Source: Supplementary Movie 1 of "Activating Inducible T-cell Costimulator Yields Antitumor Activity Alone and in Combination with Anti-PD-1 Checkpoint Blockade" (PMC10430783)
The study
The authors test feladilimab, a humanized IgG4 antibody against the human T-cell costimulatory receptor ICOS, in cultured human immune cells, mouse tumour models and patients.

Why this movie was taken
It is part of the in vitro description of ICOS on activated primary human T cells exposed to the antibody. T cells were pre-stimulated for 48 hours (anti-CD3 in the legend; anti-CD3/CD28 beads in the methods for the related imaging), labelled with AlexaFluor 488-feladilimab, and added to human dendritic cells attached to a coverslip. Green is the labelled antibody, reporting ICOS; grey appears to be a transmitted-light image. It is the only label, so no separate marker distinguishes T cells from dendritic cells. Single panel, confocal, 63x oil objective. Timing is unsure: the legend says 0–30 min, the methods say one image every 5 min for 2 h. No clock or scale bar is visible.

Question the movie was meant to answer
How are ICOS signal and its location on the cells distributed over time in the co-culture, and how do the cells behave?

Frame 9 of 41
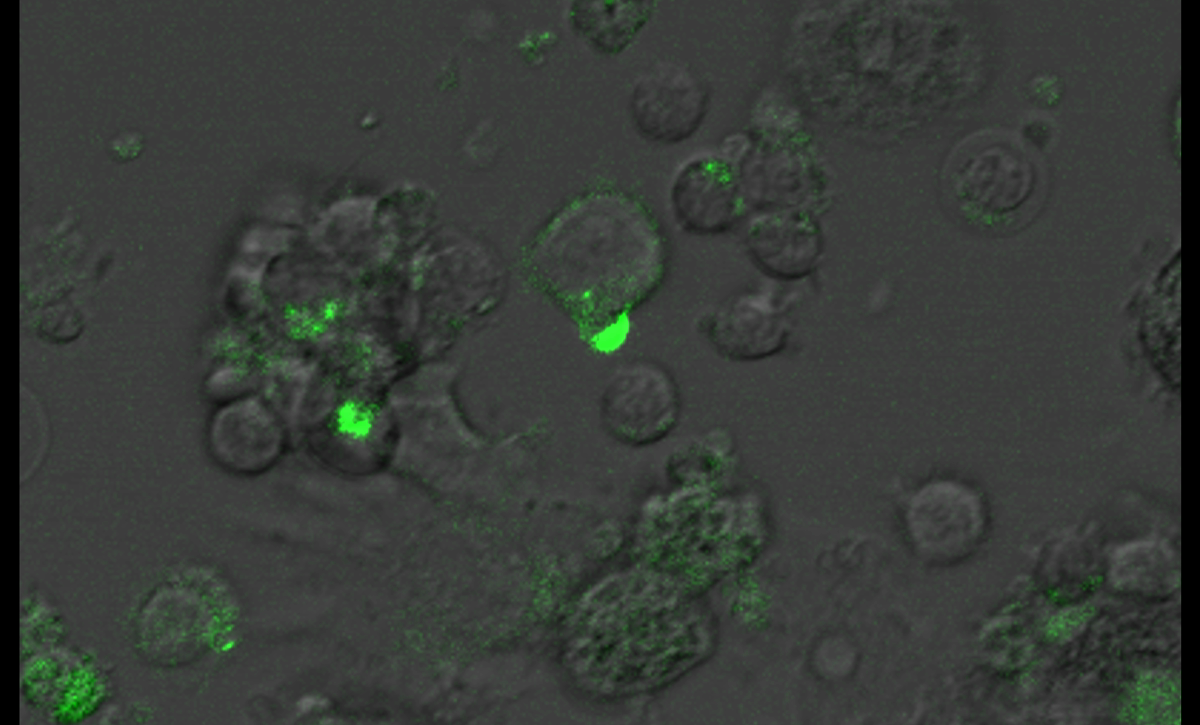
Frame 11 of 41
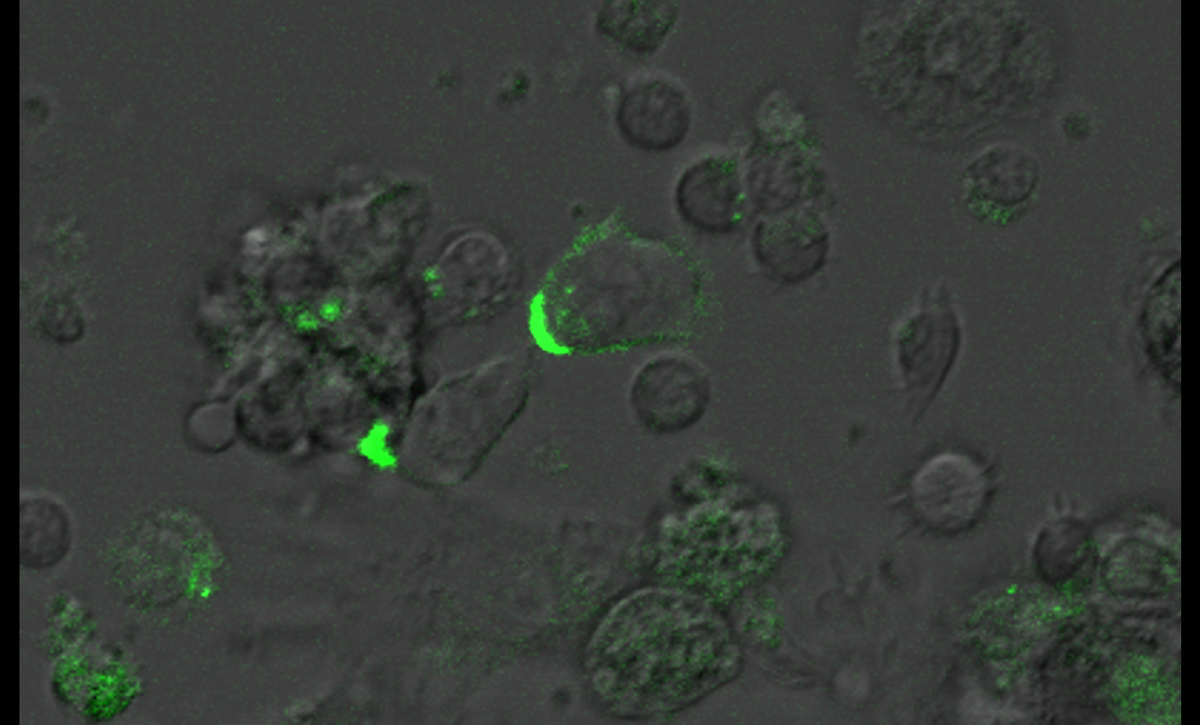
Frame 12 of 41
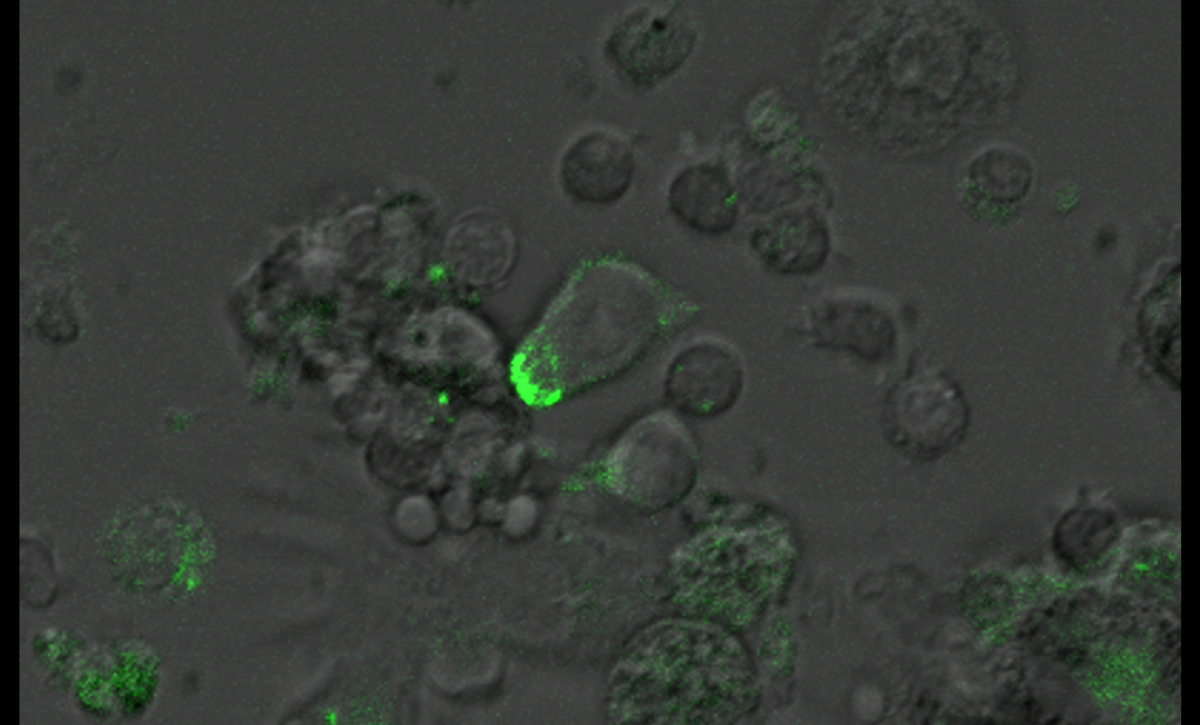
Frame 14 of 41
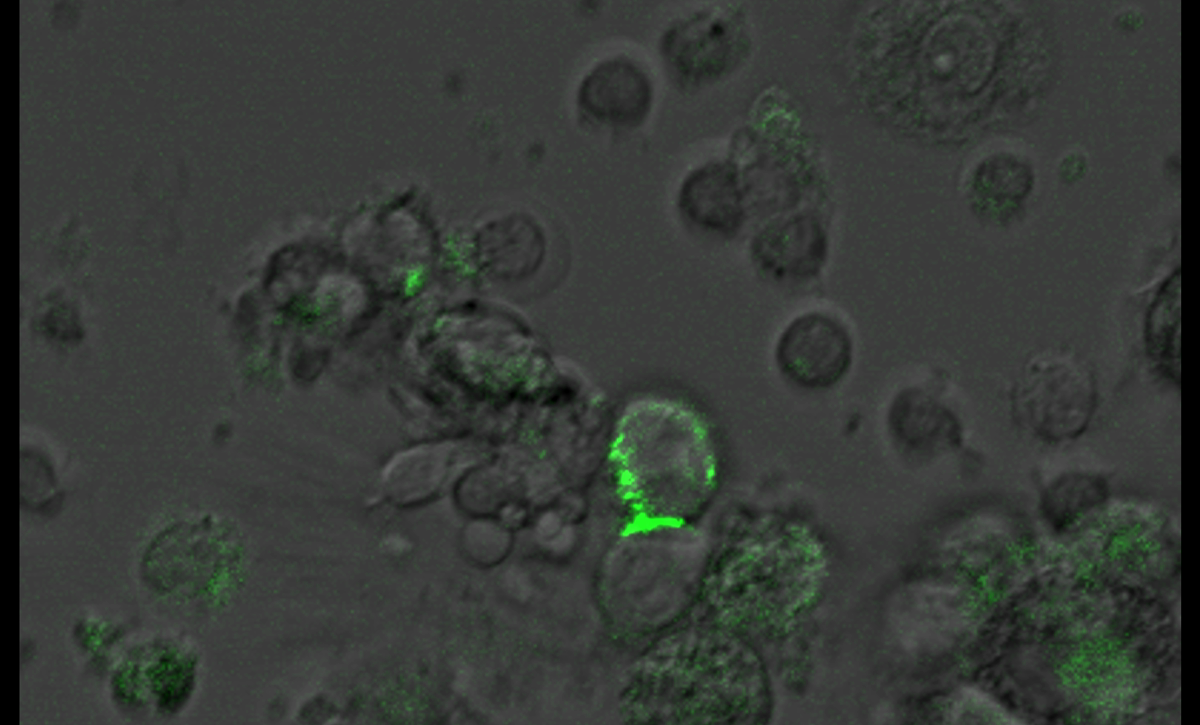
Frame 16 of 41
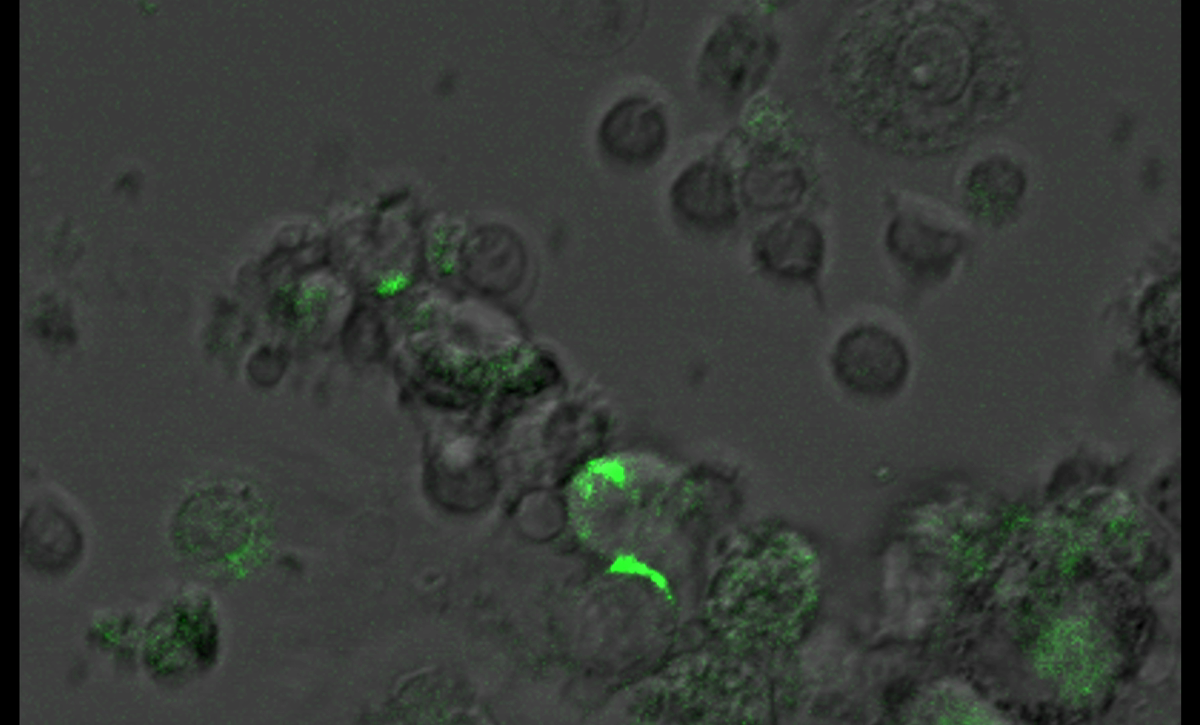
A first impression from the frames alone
A dense antibody-ICOS cap stays at the surface for most of the movie with little sign of bulk uptake. Dense surface label is present in caps at frames 9-12 and 29-41, while the cell body is mostly unlabelled whenever it is cut near its middle (11, 21, 33, 36, 39). Many antibody-capped lymphocyte receptors are later endocytosed or shed. If one image is 5 min, the span is more than 90 min. I infer that crosslinked ICOS in this cell may be held at the cortex and internalise slowly, which would matter for sustained agonism and Fc engagement. Identity is uncertain in frames 14-24, and saturated caps hide partial loss.

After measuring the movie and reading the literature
Antibody cap stays at one T cell's edge
In one T cell, antibody-labelled ICOS is still packed at the cell edge late in a roughly two-hour film, but the cap shrinks, label lies just beneath it, two other bright cells look speckled instead, and the paper already shows caps at 60 minutes.

Slow uptake of ICOS cannot be established from this movie: no surface quench, acid wash, z-stack or unsaturated exposure exists. What remains is a description of one cell.

A T cell whose receptors are bound by a two-armed antibody commonly sweeps them into a cap, which may then be swallowed or shed (established knowledge). Here a large round cell starts with a ring of label and has gathered it at one pole by frame 9. Late in the movie the cap is a crescent along the outline. Signal more than 30 pixels inside the edge stays at 1-5 units against 25-42 in the outer 15 pixels. Moving the outlines and background leaves the deep share between -1.5% and 11%, so no rise is resolved and a modest one is not excluded.

Several measurements go against retention. Just beneath the cap, 18-35 pixels in, signal is 25-30 at frames 9-12, well above the 8 that blur gives beside the early ring, and near zero on the far side of the cell. Late it is 7-16. The cap roughly halves in area, and in-section label falls while a rough bleaching reference falls less. Over a third of the bright pixels saturate in most capped frames. And in the second half only 1 of 3 bright cells carries an edge cap; the other two are speckled. Their history is unknown, so this does not prove uptake, but it forbids generalising.

Time needs care. The 41 frames hold 25 distinct images, which fits one every 5 minutes for 2 hours better than the legend's 30 minutes. The cap is unambiguously on this cell in three images early and eight late; at frames 21-24 the brightest crescent lies outside the ring-labelled cell.

The paper already shows the main point. In Figure 2B cells were bound with feladilimab, warmed, fixed and then stained, with no permeabilisation described, so it should report mainly surface antibody. Caps persist at 60 minutes as smaller, mostly fainter arcs. Figure 2C shows similar crescents after an hour with dendritic cells. This supports surface persistence and hints at partial surface loss. I found no uptake measurement in the passages read or in my searches.

I conclude that this is ordinary antibody capping, seen here in one followed cell and already illustrated by the authors. Cortical holding, crosslinking and slow internalisation remain untested, and what is left as new is only that one live cell still shows an edge cap at about two hours.

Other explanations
1. The cap is wholly or partly a submembrane endosome cluster (about 25%). For: label 18-35 px inside the edge beneath the cap is 25-30 at frames 9-12, three times the ring's blur; puncta. Against: late caps are crescents following the outline, late inner-band signal falls to 7-16, and Figure 2B's surface-type staining shows similar arcs at 60 min.

2. Substantial slow loss by uptake, shedding or transfer, hidden by saturation (about 40%, compatible with the lead). For: cap area and in-section label fall, and arcs in Figure 2B are smaller and mostly fainter at 60 min. Against: section geometry and focus also change; deep signal does not resolvably rise.

3. Uptake differs between cells: the followed blast is an exception (about 30%). For: 2 of 3 bright late cells are punctate. Against: their earlier state and identity are unknown, and puncta could be surface patches, debris or label taken by DCs.

4. The cap is held at a contact or synapse, as the authors propose (about 40%, compatible). For: late caps face the punctate neighbour. Against: the cap is already present at frame 9 with no clear partner touching it, and there is no DC marker.

5. A second labelled cell supplies part of the record at 14-24 (about 20%). For: two bright structures at 21-24, and a second capping cell nearby at 7-11. Against: one cap on the large blast at 26-41.

6. Repeated frames exaggerate duration: true of frame count, but 20 distinct images remain from 9 to 41.

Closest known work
Nearest: PMC10430783 (source, opened). Same antibody, activated T cells and caps, fixed at 15 and 60 min with surface-type staining. Left as new: only that one live cell still shows an edge cap at about 120 min on the Methods clock, with no uptake measured.

PMC7514066 (opened, passages): vopratelimab, another ICOS agonist, needs crosslinking for AKT signalling in primed CD4 T cells; no ICOS internalisation or capping passage returned.

PMC3757496 (opened, passages): uropod proteins flotillin and PIPKIγ90 cap within minutes in human T cells and gather in the uropod; similar polar capping, different proteins and trigger.

PMC10864474, PMC9917690, PMC12255069, PMC12755401 (opened, passages): no measurement of antibody-driven ICOS uptake found in the passages returned.

PMC3614947 (abstract only): the relative CTLA-4 is constitutively internalised, a contrast.

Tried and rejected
Whole-field green totals as a measure of label loss: cells and debris enter and leave and the background shifts. Debris and dim-cell boxes as a bleaching reference: too variable; only the dim-pixel mean served, and thresholding blunts it. Bright-pixel counts deeper than 18 px: they change strongly with a few pixels of outline shift (frame 2: 0-292; frame 9: 55-397; frame 39: 0-167), so I no longer use them to argue that interior label falls late. Transfer of label to the punctate neighbour: weak label is already there at 19-21 and bright puncta appear at 22, perhaps by focus or movement; not supported. The second ring cell as a replicate of retention: lost from view after about frame 11. Ten literature searches gave no direct report of ICOS-antibody uptake kinetics, weak evidence of absence.

